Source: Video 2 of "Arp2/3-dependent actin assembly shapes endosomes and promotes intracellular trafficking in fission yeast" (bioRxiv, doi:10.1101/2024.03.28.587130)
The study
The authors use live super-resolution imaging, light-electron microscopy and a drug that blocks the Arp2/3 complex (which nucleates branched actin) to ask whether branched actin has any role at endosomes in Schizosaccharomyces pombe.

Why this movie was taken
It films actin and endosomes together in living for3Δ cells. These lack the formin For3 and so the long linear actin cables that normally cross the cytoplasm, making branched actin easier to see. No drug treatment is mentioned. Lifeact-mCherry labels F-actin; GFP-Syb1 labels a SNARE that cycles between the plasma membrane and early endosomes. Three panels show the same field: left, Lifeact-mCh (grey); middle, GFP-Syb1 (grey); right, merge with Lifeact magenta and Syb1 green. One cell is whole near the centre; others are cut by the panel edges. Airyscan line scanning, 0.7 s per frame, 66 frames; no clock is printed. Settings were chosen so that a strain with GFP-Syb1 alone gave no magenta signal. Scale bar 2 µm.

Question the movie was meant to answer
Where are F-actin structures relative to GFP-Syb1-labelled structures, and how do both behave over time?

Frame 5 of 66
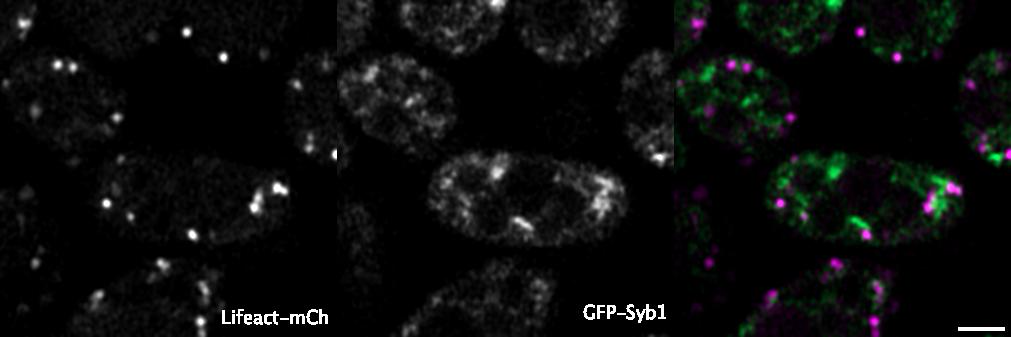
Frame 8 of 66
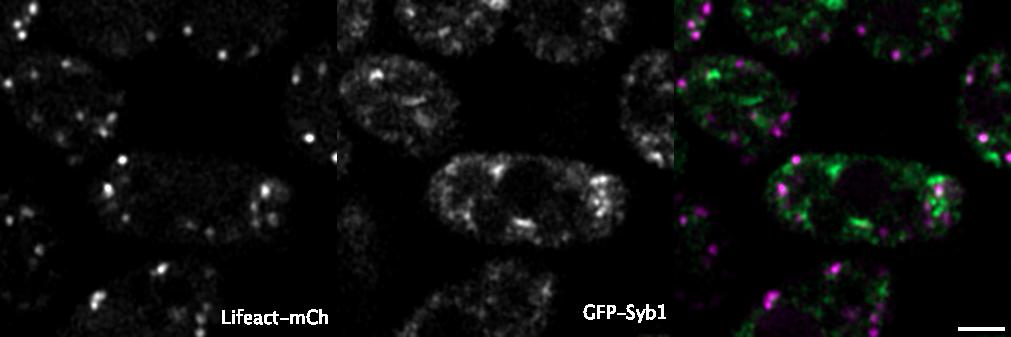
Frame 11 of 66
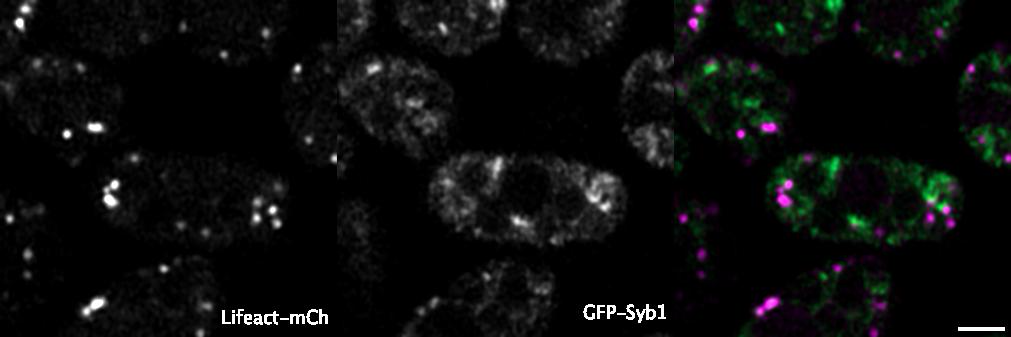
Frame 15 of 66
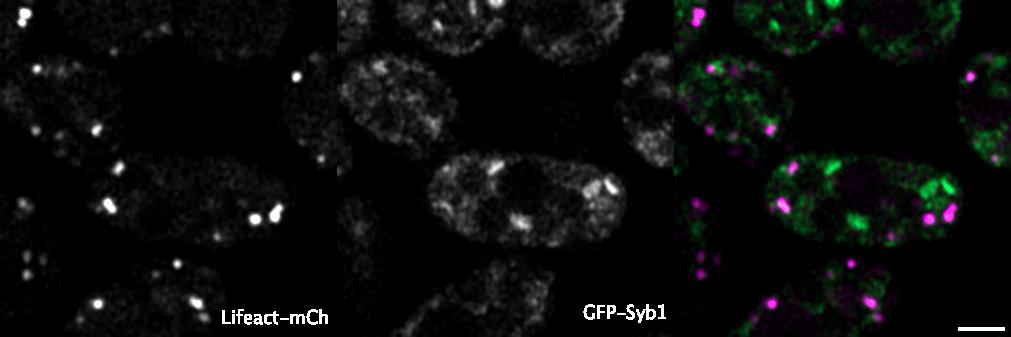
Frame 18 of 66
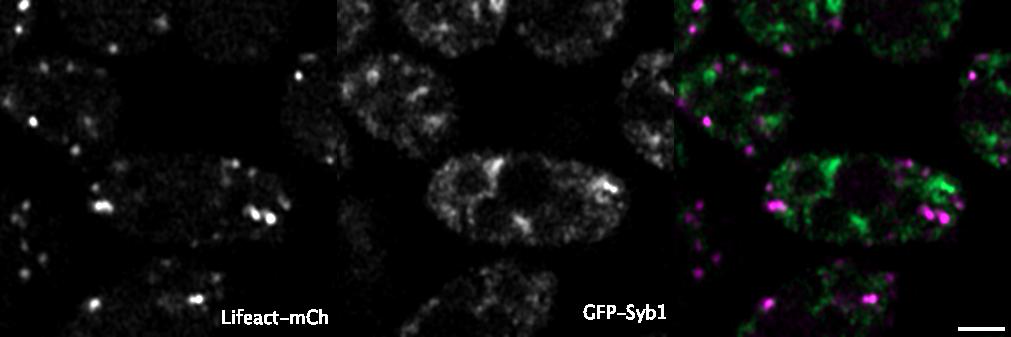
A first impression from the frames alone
One lateral endosome meets three actin patches in turn, and each patch loses its actin there. Seen: patches move onto or beside the rod and lose most of their actin at about frames 6-8, 30-31 and 62-64, while Syb1 membrane remains. Known: endocytic vesicles shed actin after internalization, and the early endosome/TGN receives endocytic cargo. Inference: the rod may be a repeated receiving station, with uncoating linked to arrival, without visible For3 cables. Fusion is unresolved, and three events may reflect an endocytic site that happens to lie beside it.

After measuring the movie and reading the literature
Three actin patches fade at one endosome
In one fission yeast cell, three actin patches from the same stretch of cell edge fade on one nearby endosome, but a three-patch spot like this also appears in most time-scrambled controls, and touching an endosome does not measurably hasten actin loss.

Two tests the claim needs cannot be run: no cargo is labelled in this movie, so entry and fusion are unseen, and there is one optical plane. Two that could be run went against it: actin loss is not earlier after contact than in shifted controls, and repeated use of one site is no more than geometry gives.

Fission yeast takes up membrane through actin patches that assemble at the cortex, push a vesicle inward and lose their actin. The reader proposed that one Syb1 compartment receives such vesicles repeatedly and that arrival is linked to uncoating.

The observation holds for 3 events at 1 compartment in 1 cell. The second patch is cleanest: it rises at the cortex, moves onto the rod and falls from 237 to 69 to 15 grey levels in two frames. The first dims but leaves a faint spot; the third overlaps the compartment for about 5 s before vanishing (images). Seven tracks pass within 1.3 µm; three lose actin on it and four do not. At the opposite lateral rod none of four touch. The compartment is a rod early and a blob later, so its identity is inferred.

Repetition is not special. Among 127 tracks, 21 arrive and fade at Syb1, against 20 when Syb1 is shifted in time; 83% of shifts contain a site with three such events. Video 3 has no repeated site. The lag from contact to half-loss is 3.5 s real and shifted, and early loss is no commoner (0.26 against 0.36); the test would see coupling of about half of arrivals, not less. Some results lean the other way: overlap at loss is raised in the whole field, though so is overlap at birth, and the final fall is somewhat shorter in contact in Video 3 (P about 0.03) and in one looser Video 2 analysis, but not in the strict one.

The simplest account is that vesicles leave a cortical stretch about half a micrometre from an endosome and their actin runs out on its usual schedule as they get there. That the endosome takes them in is plausible, since FM4-64 reaches Syb1 endosomes by 5 min.

The source names incoming actin-coated vesicles as a partial explanation, and Fig 3B shows the third patch without comment. Budding yeast vesicles were already filmed stopping 3-6 s at the Tlg2 compartment and disappearing there (PMC10361720). What is left is a tidy example in one cable-deficient fission yeast cell.

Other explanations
1. Contact triggers or speeds actin loss: about 10%. For: B vanishes within two frames of lying fully on the rod; shorter final fall in contact in Video 3 and in one Video 2 setting. Against: strict Video 2 difference -0.54 s vs -0.22 shifted, P 0.15; deep Video 2 patches 2.8 s either way; no early-loss excess in either movie.
2. Projection: patches pass above or below the compartment: about 10% for all three, more for any one. For: single optical plane; shifted controls give as many coincidences. Against: A and B travel onto the rod.
3. Actin made on the endosome itself, the authors' reading for part of the signal: under 5% here, since B and C brighten at the cortical side first (A was already bright at frame 1). Not tested elsewhere in the cell.
4. Channel mixing or Syb1 cargo inside patches: Syb1 at patches has a sharp zero-lag peak (z 0.82 vs 0.68 and 0.65 one frame either side). It can inflate contact calls, not cause actin loss.
5. Patches leave focus instead of losing actin: possible for any one; not separable in one plane.

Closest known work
Nearest: PMC10361720 (opened), eLife 2023, budding yeast. Abp1-mCherry vesicles move to the Tlg2 early/sorting compartment, stay 3-6 s and disappear there; at least 18% did so, others lost Abp1 earlier; timing attributed to actin depolymerisation and not constant. Same: patch reaches compartment, dwells seconds, disappears. Differs: species, marker, actin cables present. Left as new: a fission yeast example without For3 cables, three times at one compartment, with the repetition no more than geometry predicts.
PMC4775215 (opened): vesicles move to early endosomes along cables in budding yeast; differs by cable dependence.
PMC6908435 (opened): fission yeast patches move inward after scission; no endosome marker in the passages read.
PMC7265315 (opened): same laboratory, Syb1 sterol compartments under Arp2/3 inhibition; no patch arrival in the passages read.
Pelham and Chang 2001 and Huckaba 2004, cited by the source for patch travel to endosomes: not opened.

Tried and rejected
Drift, repeated frames, bleaching. Rise of compartment Syb1 as sign of fusion: no step beyond noise. Contact enrichment as targeting: birth contact equally enriched. Movement towards Syb1: none (-0.015 µm vs -0.065 shifted). Arrival fraction: Video 2 0.57 vs 0.49 (P 0.04), looser linking 0.60 vs 0.49 (P 0.08), Video 3 0.33 vs 0.42: not robust. Repetition at one site: matched by shifts. A first cell mask missed the central cell and was replaced. The strict end filter missed event C; the relaxed filter recovers all three. Shifted Syb1 keeps static geometry: it tests coupling in time, not whether endosomes sit beside endocytic zones. P values are uncorrected for several tests. Not possible here: cargo tracing into this compartment, z-stacks, a For3-positive Lifeact movie.

